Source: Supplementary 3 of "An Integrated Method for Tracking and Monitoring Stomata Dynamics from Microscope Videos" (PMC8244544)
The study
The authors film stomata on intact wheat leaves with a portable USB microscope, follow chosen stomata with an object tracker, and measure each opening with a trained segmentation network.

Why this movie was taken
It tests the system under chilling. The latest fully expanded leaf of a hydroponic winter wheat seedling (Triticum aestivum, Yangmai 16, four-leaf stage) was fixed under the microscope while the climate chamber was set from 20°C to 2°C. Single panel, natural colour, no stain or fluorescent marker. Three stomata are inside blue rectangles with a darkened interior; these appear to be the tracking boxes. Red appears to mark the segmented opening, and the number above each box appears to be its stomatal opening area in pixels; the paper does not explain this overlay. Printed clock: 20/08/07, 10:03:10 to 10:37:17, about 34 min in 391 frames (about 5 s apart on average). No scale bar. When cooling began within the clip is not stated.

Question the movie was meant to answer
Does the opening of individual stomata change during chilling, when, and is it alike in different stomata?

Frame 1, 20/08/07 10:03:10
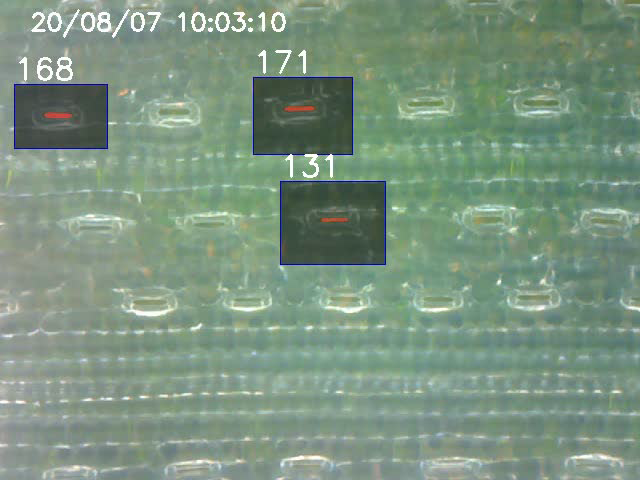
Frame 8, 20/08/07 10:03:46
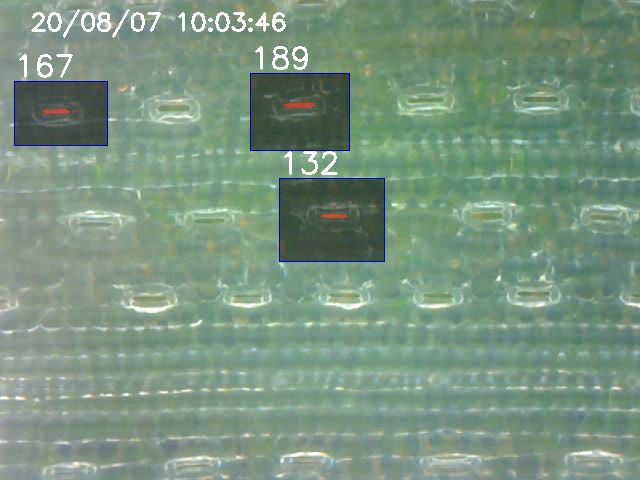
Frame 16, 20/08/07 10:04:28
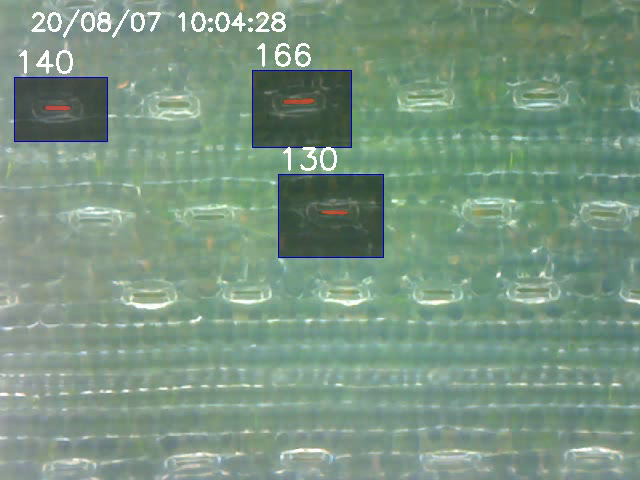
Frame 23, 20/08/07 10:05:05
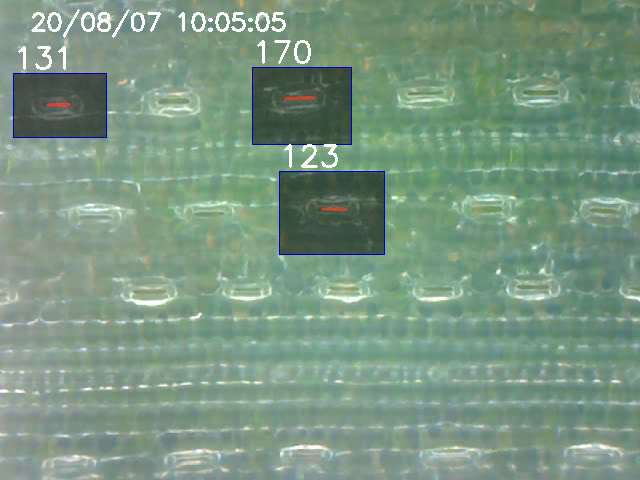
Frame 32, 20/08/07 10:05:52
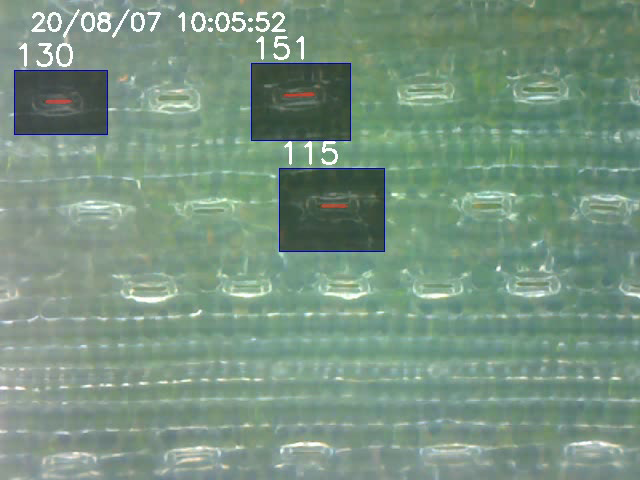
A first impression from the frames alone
Closure occurs in two shared steps separated by a pause, which may reflect two different cues. Tracked areas and untracked slits fall in the first minutes, hold for several minutes around 10:08 to 10:13, then fall again to near closure. The first stoma still reads 135 at 10:11:54 and 133 at 10:13:50, before dropping to 112 by 10:15:45. Narrowing starts almost at once, with no stable baseline. I therefore infer that the first step could be a reaction to clamping, microscope light or a humidity change, and only the second a response to cold. A single cue with staged ion loss, or stepped chamber cooling, would also give two steps. If the first step is a handling effect, a chilling response delay measured from this clip would be wrong.

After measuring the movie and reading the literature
Some wheat stomata pause partway through closing
In this one wheat leaf a few of the leaf pores that could be measured (clearly 2 of 9, at most 6 of 9) close, stall for minutes and then finish closing while others do not, and the film appears to be mislabelled: it matches the paper's drought (PEG) experiment, not the chilling one.

The cause of the pause is untested: the clip has no baseline, no untreated leaf and no water-status record. What can be tested is whether the pause exists and which experiment this is.

The first reader saw two shared closing steps, perhaps handling and then cold. I measured pore width in untracked stomata, away from the noisy overlay. Of nine with usable traces, two (U1 and U6) clearly fall, hold at 4.6-5.3 pixels and fall again. U5 does so at 3.0 pixels. U4, U8 and U10 fit that shape only near the resolution floor; U3 and U7 show no hold; U2 is indeterminate. Only U6 re-widens significantly, and by a fraction of a pixel. The median width slows between five and ten minutes without stopping. So a pause is real in a minority of stomata, and 'shared' is too strong.

The same measurement in the other movie found no clear mid-width hold in twelve untracked pores. That argues against a method artefact, although the overlay there does hold in two of three tracked stomata.

The leaf also changes. At about five minutes drift reverses, and spacing across the leaf begins to shrink, reaching 1.3%, against 0.2% along it. The shrinkage is uneven, so rolling or tilt may contribute. The leaf in the other movie widens.

The paper's figures explain which experiment this is. Its drought figure, 7b, shows this field at 20/08/07 10:03:09; its chilling figure, 6a, is stamped 20/09/10 14:46:37, like the other movie. The two supplementary videos appear swapped, so this is very probably the 15% PEG root treatment (Methods), and no chilling delay should be read from it. Figure 7a already plots a shoulder at about 4-10 minutes without comment, and conductance on another leaf falls from time zero. That weakens a purely microscope-handling origin for the first step but does not exclude it.

My preferred reading, an inference at about 40%, is one osmotic cue with a brief hydraulic offset: epidermal turgor loss relieves some guard cells while closure proceeds. Wrong-way responses are well known, and a cucumber study links one to leaf movement under the microscope. For it, the U6 pause starts at 4.5-5.5 minutes, with shrinkage. Against it, U4, U8 and U10 slow earlier, and neighbours do not pause. Ordinary variation among stomata is nearly as likely.

A decisive test would film settled leaves for 20 minutes before PEG or a mock solution change, recording leaf thickness, temperature and humidity alongside every pore width.

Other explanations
1. Individually variable kinetics or oscillation, no shared event (about 35%). For: 2 of 9 without hold, start times from 2 to 5 min, only one pore re-widens; overlay holds also in the chilling movie. Against: second break at 9-9.5 min in U1, U5 and U6.
2. Handling, lamp or clamp response first, then PEG (about 15%). For: no baseline, closing in the first minute. Against: Gs on a different leaf in a different instrument also falls from time zero (Fig 7a), though that leaf was clamped too. Not excluded, not testable here.
3. Segmentation, width-floor or viewing artefact (about 10%). For: overlay flickers; U4, U8 and U10 hold near the floor; drift reverses at about 5 min. Against: U1 and U6 hold at 4.6-5.3 px without the overlay, and the same method gives no clear hold in 12 pores of the other movie.
4. Cold as the second cue, as first proposed (below 5%): contradicted by the date and field match to the drought figure.

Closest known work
Nearest: PMC13353751 (opened): cucumber, rapid leaf warming; a wrong-way-like conductance rise with leaf movement seen under the microscope, active control returning after about 4 min. Same: aperture and leaf-surface movement linked, minute scale. Differs: species, trigger, no pause inside a closure.
PMC3779832 (opened): sunflower vein cutting, transient rise in conductance attributed to lost epidermal turgor, citing Raschke 1970 on maize. Same proposed mechanism; gas exchange, other trigger.
PMC8244544 (source, opened): same recording; shoulder plotted in Fig 7a, not described; strain not measured.
PMC9983753 (opened passages): same group and cultivar, in-situ stomata under PEG over hours; no minute-scale pause in passages read.
PMC5853609 (opened passages): ABA rises within 5-10 min of turgor loss in Arabidopsis; compatible timing only.
PMC12050386 (opened passages): inter-vein distance as a water-status index in maize.
PMC4513549 (search result only): hydraulic closure first, ABA later, grapevine.
Left as new: stoma-by-stoma pause during closure in wheat, with cross-leaf shrinkage starting at about the same time, in one leaf.

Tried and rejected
- 'All stomata share the pause': rejected, clear in 2 of 9, absent in U3 and U7.
- 'Pause begins with shrinkage in every pausing stoma': rejected; U4, U8 and U10 start earlier. U4 was first read as only slowing; the bootstrap fit allows an early hold.
- Box finding by blue fill failed on 353 frames; replaced by fixed regions with red counts. Printed numbers were checked at sample frames, not OCR-read.
- Peak-to-peak wall distance jumped between ridges and was dropped. Width traces fail in several stomata after about 15 min in this clip and after closure in the other movie (jumps in a check are not openings).
- Uniform shrinkage: band strain was uneven. Pure zoom: rejected, strain is about six times larger across than along.
- Literature searches returned no described two-step closure in wheat under PEG; they cover titles and abstracts only.
- Not possible here: untreated control, pre-treatment baseline, turgor, temperature or humidity.

